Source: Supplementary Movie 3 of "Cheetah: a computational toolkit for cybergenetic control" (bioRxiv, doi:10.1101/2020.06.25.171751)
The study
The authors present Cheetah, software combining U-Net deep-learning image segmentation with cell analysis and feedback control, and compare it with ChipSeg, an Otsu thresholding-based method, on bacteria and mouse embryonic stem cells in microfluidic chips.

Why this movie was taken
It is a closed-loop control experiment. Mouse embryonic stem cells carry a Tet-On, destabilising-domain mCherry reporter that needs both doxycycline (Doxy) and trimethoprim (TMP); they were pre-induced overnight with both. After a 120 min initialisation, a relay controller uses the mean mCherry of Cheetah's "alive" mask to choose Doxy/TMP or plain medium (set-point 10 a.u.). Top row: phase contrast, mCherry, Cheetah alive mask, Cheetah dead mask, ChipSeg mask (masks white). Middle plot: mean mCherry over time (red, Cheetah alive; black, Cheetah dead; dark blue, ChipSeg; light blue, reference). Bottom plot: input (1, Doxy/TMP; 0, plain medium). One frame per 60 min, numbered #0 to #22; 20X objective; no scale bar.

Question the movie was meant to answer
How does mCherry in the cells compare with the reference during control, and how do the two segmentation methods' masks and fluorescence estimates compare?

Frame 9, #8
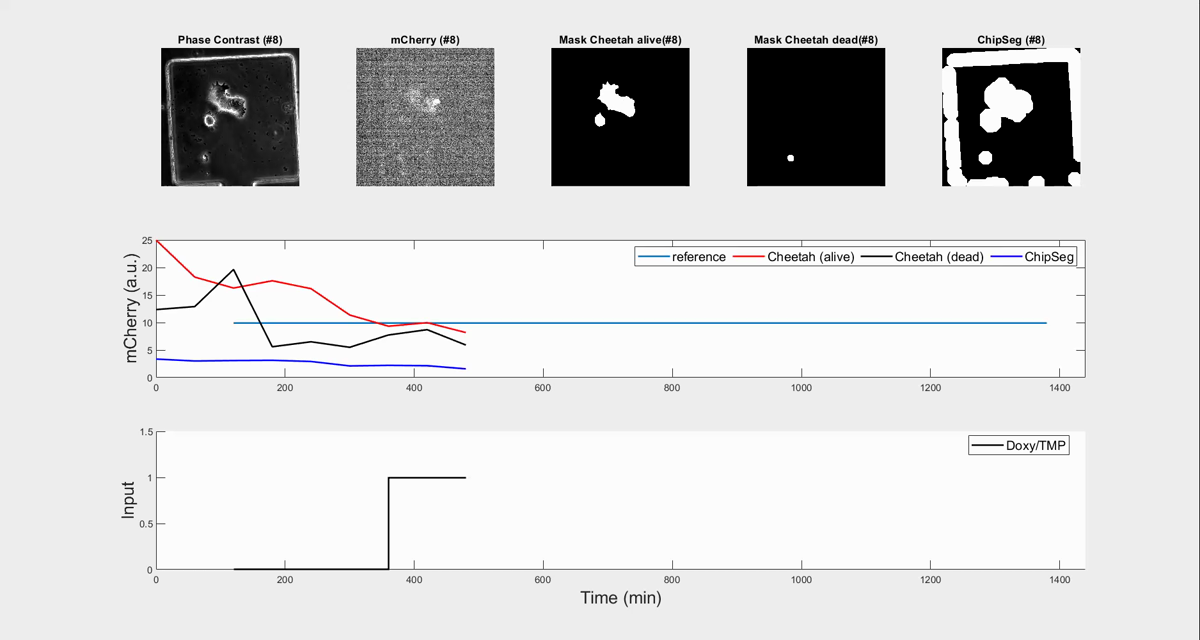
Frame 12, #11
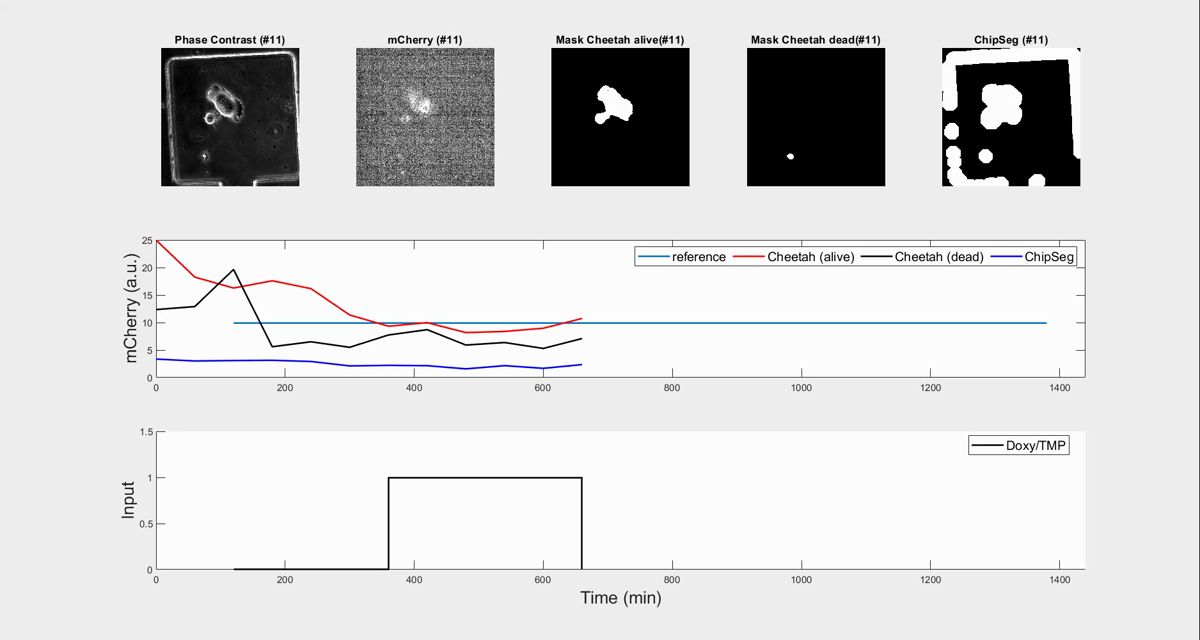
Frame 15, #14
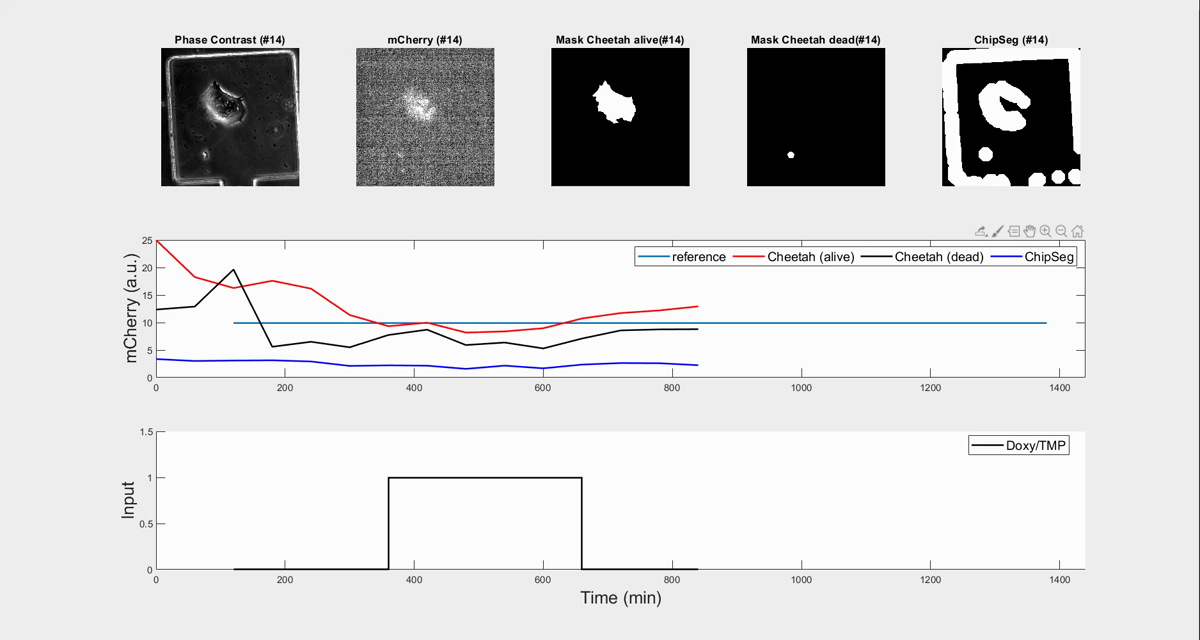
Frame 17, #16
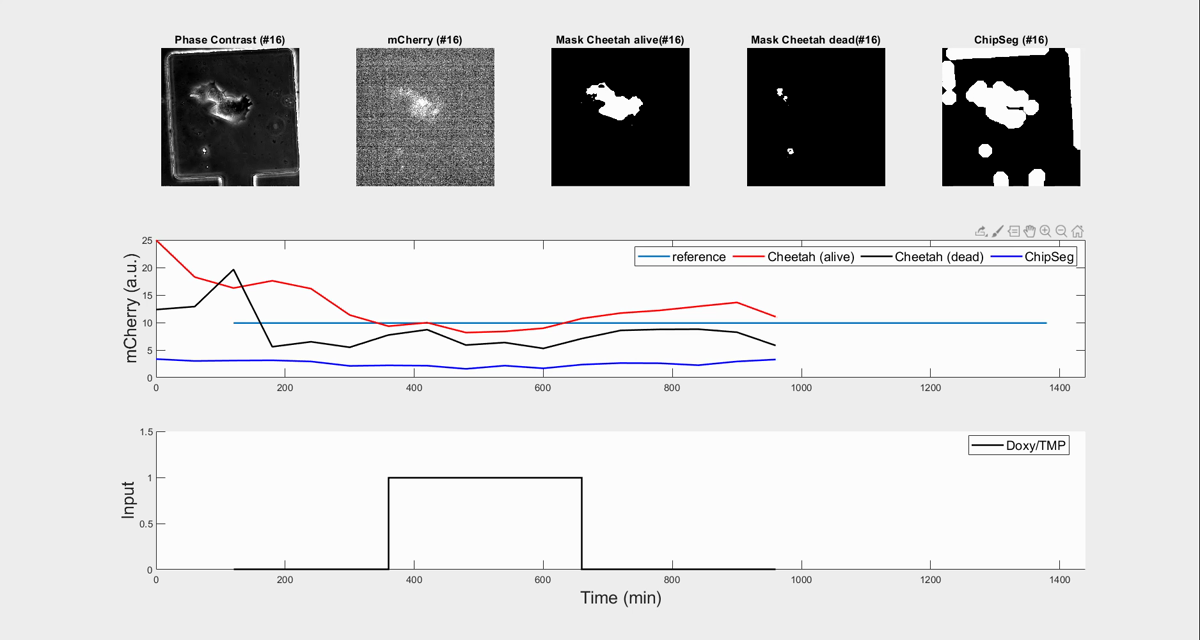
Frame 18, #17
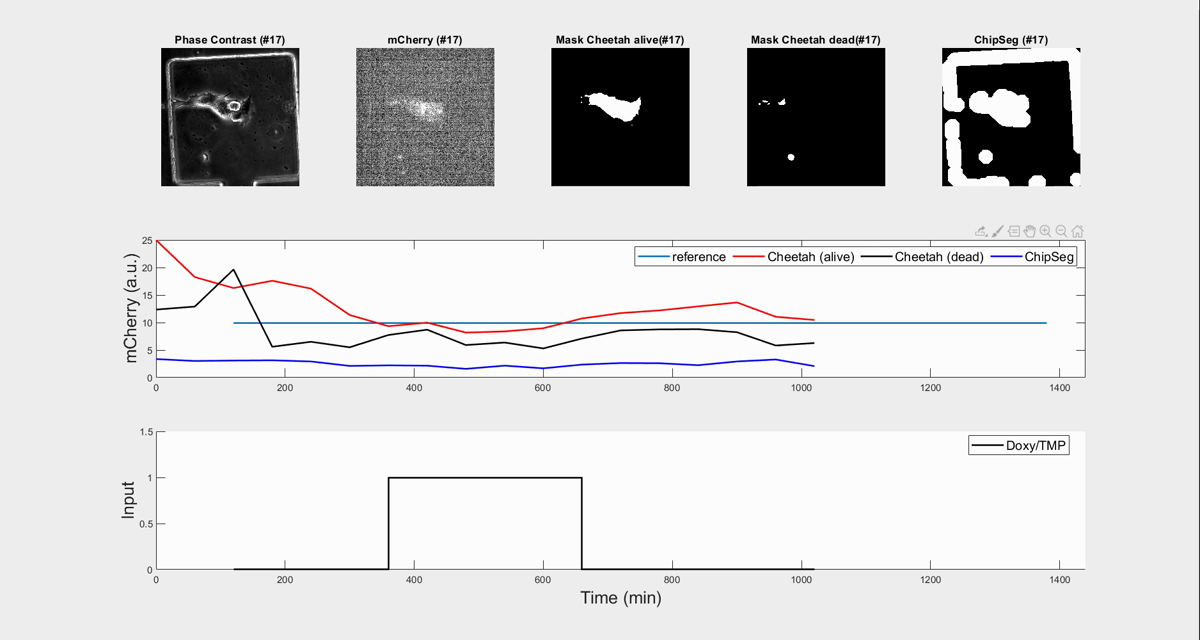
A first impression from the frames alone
Lag after drug removal differs with induction history: about 2 h plateau after overnight induction, 4 h rise after a 5 h pulse. Seen: after plain medium starts at 120 min the live-cell mean holds near 16-17.5 a.u. for two hours, then falls. After the switch at 660 min it climbs from about 10.8 to 13.7 a.u. until 900 min, while area also grows. Known: losing TMP should expose the destabilising domain to degradation, and losing doxycycline should wind down transcription. Inference: a near-saturated state can only plateau, whereas a 5 h pulse leaves mRNA and immature mCherry still rising. The 4 h length is still long for a TMP-gated protein and could reflect retained drug, drug carry-over in the chip, slow mCherry maturation, or a history-dependent change in turnover.

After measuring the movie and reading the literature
Stem-cell reporter keeps brightening after drug removal
One small stem-cell colony kept brightening for four hours after inducing drugs were switched off, against a two-hour plateau after its earlier, longer induction; the difference is real in this colony, but whether induction history causes it is untested and the replicates do not settle it.

What is missing comes first: nobody here measured drug clearance, mRNA or maturation, and the movie holds one colony with one switch-off of each kind. Cause is therefore untested.

The reporter needs doxycycline for transcription and TMP for stability. Its mean holds at 16.3, 17.6, 16.1 after the first withdrawal and then falls to 11.4; after a 5 h pulse it climbs from 10.8 to 13.7 over four hours. Noise-normalised colony light agrees (r=0.99), so the change is in the images. Correcting for area shortens the plateau to about 1 h, because at 240 min a rounded cell and smaller mask prop up the mean; the later rise stays, 3 h long. The asymmetry is therefore not an area artefact. Debris brightens in parallel, a weak hint of drift.

Some of this is ordinary. A saturated colony can only hold or fall, whereas a colony still responding can overshoot after drug leaves. A history-free model with one lag reproduces a flat start and a rise peaking at 780-840 min. But it fits poorly, and separate lags of 0 and about 190 min fit better. Simulated autocorrelated noise produced so large an improvement in only 1% of 315 runs and so large a lag difference in 2%, although differences of at least 2 h in either direction came up in 15%. The pattern was picked after seeing the data, so these figures flatter it.

The replicates are mixed. The plateau appears in 0 of 5 other long-induction switch-offs, of which only Supplementary Figure 1D is clean: it falls 39, 32, 21, 12. For a comparable pulse there is one case, again 1D. It dips 18 to 15 an hour after a 6 h pulse, receives drug for another hour, and then stands at 23-25. That may be a continuing rise with a noisy dip or a response to the new pulse. Supplementary Figure 1C cannot help, since its live, dead and ChipSeg curves move together. Chambers given the same inputs differed widely in error (1.4-16 against 1.1), and open-loop Movie 2 swings about 161, 73, 135.

Figure 3D prints the trace without discussing lag in the text read. The group's earlier paper reports persistent stability after TMP removal and inevitable relay oscillations (PMC6775159).

Verdict: observation confirmed in 1 of 1 colony. Ordinary delay plus variation is likeliest (about 65%, inference). A history-dependent lag remains possible, about 10%; the acquired Atto488 channel could time medium exchange and test carry-over.

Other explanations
1. Extra drug retention or slow medium exchange at the second switch: about 15%. For: the fitted late lag of about 190 min; wash-out concern in PMC6775159; slow tetracycline dilution in PMC6328932. Against: overnight loading should retain more drug, yet the first switch was faster. Untested: Atto488 was in the drug syringe and a green channel was acquired, but neither is in the movie.
2. Shared optical or background drift: about 10% as main cause, more as contributor. For: debris rises alongside at 600-840 min. Against: colony rises over local background; overall alive/dead link not significant.
3. True history-dependent turnover or promoter memory: about 7%. For: the two-lag fit and an ambiguous replicate 1D. Against: no direct test; no mechanism measured.
The remainder is other or mixed causes.

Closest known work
PMC6775159 (opened in passages; figures and supplements not seen) is nearest: same mESC reporter, relay control and 120 min calibration. It reports 80% protein reduction 8 h after removal following 14 h induction, partial persistence of stability despite TMP removal, and oscillations inevitable with relay control and hourly sampling. A rise after withdrawal is reported in HeLa Tet-On cells, but as not notable in mESC Tet-On or HeLa DD cells, so a rise in mESC DD cells is not itself reported in the passages read. Left as new: only the unequal lag after a 5 h versus overnight pulse, in one colony.
PMC6328932 (opened in passages): slow tetracycline dilution; no pulse-length comparison there.
PMC13288455 and PMC5802385 (not opened; search openings only): DD degradation without TMP; mCherry maturation.

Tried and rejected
Rejected: plotting or scaling error (r=0.99 with noise-normalised pixels); area dilution as cause of the second rise (mean and area both rise). Partly kept: area effect on the 240 min point; debris drift.
My own corrections: the first version said all short-pulse replicates fall by the next image and used that against the claim. Enlarged, 1C is common-mode and 1D recovers to 23-25 after its 6 h pulse, so that argument is withdrawn. I also said noise could not be judged; the simulation now favours unequal lags.
Not used: ChipSeg digitisation (colour confusion), mask counts in a check (panel edges; replaced), partial Movie 2 digitisation and its unstable pixel noise. Searches found no pulse-length step-off study of a Tet/DD reporter; weak evidence, as only titles and abstracts are searched.

